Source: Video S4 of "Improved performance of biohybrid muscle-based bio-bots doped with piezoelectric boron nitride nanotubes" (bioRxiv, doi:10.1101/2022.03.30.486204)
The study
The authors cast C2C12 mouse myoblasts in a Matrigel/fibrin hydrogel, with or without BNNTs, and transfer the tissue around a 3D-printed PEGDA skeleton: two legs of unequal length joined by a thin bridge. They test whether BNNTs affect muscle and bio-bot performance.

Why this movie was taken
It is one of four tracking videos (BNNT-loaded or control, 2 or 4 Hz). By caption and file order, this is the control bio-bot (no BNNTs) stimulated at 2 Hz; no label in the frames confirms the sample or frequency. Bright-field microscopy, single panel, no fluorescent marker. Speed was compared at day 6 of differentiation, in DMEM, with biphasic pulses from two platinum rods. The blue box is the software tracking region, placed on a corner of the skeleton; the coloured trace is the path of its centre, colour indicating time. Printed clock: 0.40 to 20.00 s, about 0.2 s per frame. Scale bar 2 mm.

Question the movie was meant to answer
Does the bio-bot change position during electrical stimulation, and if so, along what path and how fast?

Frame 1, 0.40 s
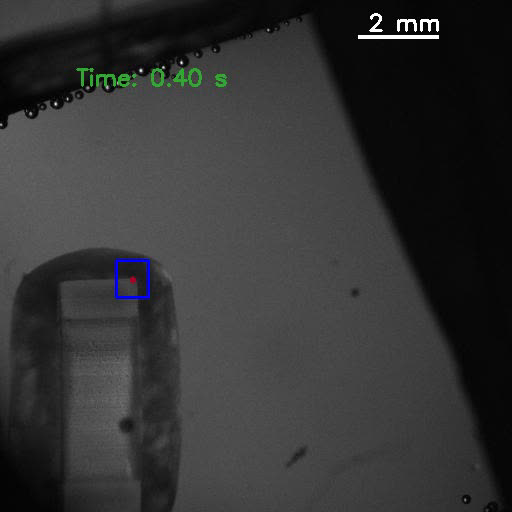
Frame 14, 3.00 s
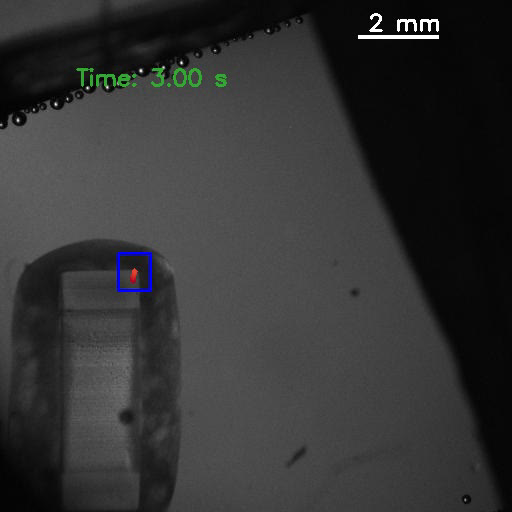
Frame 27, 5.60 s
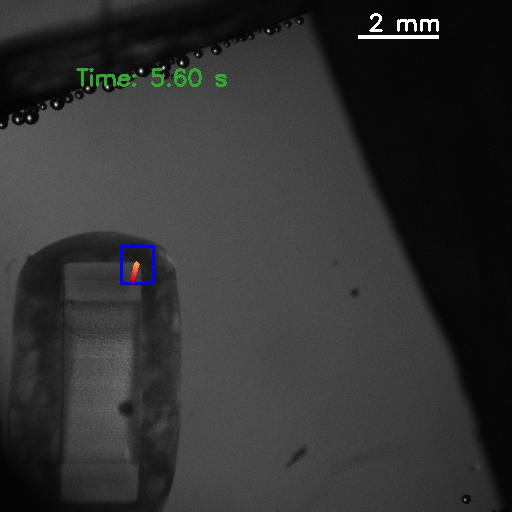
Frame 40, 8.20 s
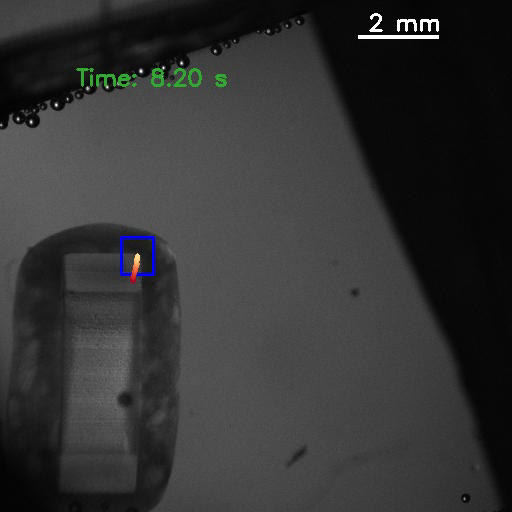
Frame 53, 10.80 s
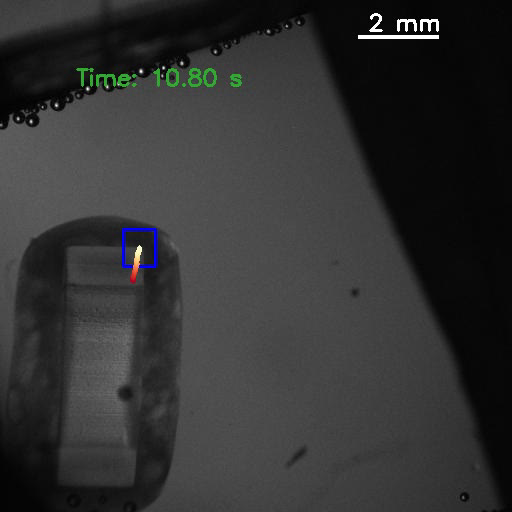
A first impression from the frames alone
Net step per twitch (about 40 µm) is more than twice the leg-block closure seen from above (15-20 µm). In an idealised two-foot friction ratchet, where the legs close and reopen and each foot alternately holds, the gain per cycle cannot exceed the change in foot spacing. The earlier notes measured about 1.5 mm over some 37 twitches, so just over 40 µm retained per twitch, while the blocks close only about 15-20 µm. Both ends also lurch forward together by about 50 µm instead of moving toward each other. Leg closure at block level therefore cannot account for the stride. Possible explanations are that the hidden feet close much more than the blocks because the legs tilt as the bridge bends, that the whole body rocks or briefly unloads and slides, or that something other than the two feet is the anchor. This is more specific than the unequal-friction account in the notes.

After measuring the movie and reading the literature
Walking muscle robot's step fits its contraction
In this movie the muscle robot gains about 43 micrometres per twitch, more than the tops of its legs appear to close, but the muscle ring around the legs closes by roughly 40-75 micrometres, so an ordinary hold-and-pull gait could account for most of the step, although the feet are hidden and were not measured.

What cannot be tested comes first: the feet are hidden, and no movie shows the robot from the side, so foot closure, leg tilt and body pitch are inferred.

The first reader noticed that this control bio-bot gains more per twitch than its leg blocks appear to close. The numbers largely stand. Its motion carries a sharp line at 0.374 cycles per frame with the expected aliased harmonics. Two companion movies imply nearly the same camera rate, 5.25-5.34 fps, as S4 does (5.35) if it is 2 Hz as captioned. The net step is then 43 µm. Folding all frames into one twitch gives outer-edge closure of 17.6±1.8 µm, but inner-edge closure of 31.8±2.1 µm. Block tops lurch forward together, 42 µm in front and 58-62 µm at the rear, recoil, and advance again. Dish dust is still.

The puzzle weakens once other parts are followed. While the block tops lurch, the front edge of the muscle ring and two front-corner features scarcely move (+7.5, -1.5, +13 µm), whereas tissue beside the rear half goes forward 65 µm. Ring closure is about 40 to 74 µm depending on the landmarks; from front edge to rear tissue spot it exceeds the step in 15 of 15 peak frames. The front block also seems to widen by 16 µm (15 of 15), as a tilting block would. I infer that the front leg rotates over a nearly held foot, so block tops under-report closure lower down: the reader's first alternative.

Several results go against a clean version. The rear slips back half its gain, and later both ends push forward together, which an ideal ratchet does not do. The other S4 block and the leading S2 block show no clear widening, and in S2 block tops move mainly as the ring reopens. Tissue squashing on the legs and some body rocking therefore remain possible.

Drift is excluded as the main cause by the near-rest between twitches, and a missed peak by folding.

Step larger than block closure holds in 2 of 3 measurable movies: S4 and S2. S3 shows the reverse, and S1 was unreadable. Ring closure is at least the step in all three, one robot each.

The paper already attributes walking to friction between unequal legs and reports only corner speed. The control trace in Figure 4C, labelled 4 Hz, appears to be this 2 Hz movie, a question for the authors. The finding is a measurement caution with a largely ordinary explanation.

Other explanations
1. Missed peak (slow camera): rejected. Folding fills the cycle and outer-edge closure saturates at 15-20 µm. About 2%.
2. Wrong twitch rate (S4 really 4 Hz, as Figure 4C would suggest): step 25.8 µm, still above outer-edge closure but below inner-edge and ring closure. The other two readable movies favour 2 Hz. About 7%, and compatible with the main reading.
3. Passive drift by flow or slope: not the main cause; 3.3-3.7 µm in the quiet 0.37 cycle against about 16 expected from steady drift. Rest steps starting slightly earlier in the cycle, which include the late push, average 9-11.5 µm, also below 16. About 2%.
4. Whole-body pitching or brief unloading and sliding: the rebound (rear 58 to 28 to 41 µm) and the late common push favour some of it; the near-stationary front tissue edge and corners argue against it as the main source. About 13% as main source, likely as a component.
5. Tissue squashes on a near-rigid skeleton, so ring closure is not foot closure: supported by the weak or absent block widening in three of the four blocks examined in S4 and S2; the S4 front block speaks against it. About 15%.
6. Camera, stage or tracking artefact: rejected, dish marks are still. Below 1%.

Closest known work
Nearest opened: the source preprint 10.1101/2022.03.30.486204, which asserts the friction mechanism. What is left as new is only a per-twitch, per-level measurement in one movie, with a partial repeat in a second.
PMC5476614 (opened, keyword passages): same hydrogel bio-bot platform; says a 319 kPa beam gives deflection high enough for locomotion, which fits bending-driven legs; the passages returned do not compare stride with closure.
Cvetkovic 2014 (not opened; known here through the source): leg asymmetry shown necessary by experiment and simulation. A guessed PMC id failed, so whether it measures foot closure or tilt is unchecked, and novelty cannot be claimed against it.
PMC10477847 and PMC12015574 (search openings only): friction- or adhesion-based crawlers of other kinds.

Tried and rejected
Discarded: rear outer block edge before frame 23 (outside the frame), central rear tissue edge and bubbles 2 and 3 (correlation 0.3 or below), S2 bridge patch (0.78, a check's parent). S1 spacing gave no twitch line. Passive-drift test negative. S3 checked with seven patches: its large block closure is real, but its scale is unmarked and the 4 Hz alias gives only four phases. Not runnable on these data: foot spacing, leg tilt from the side, body pitch, and confirmation that the front-corner features are foot plates. Ten searches found no open paper that measures foot closure against stride in this robot.

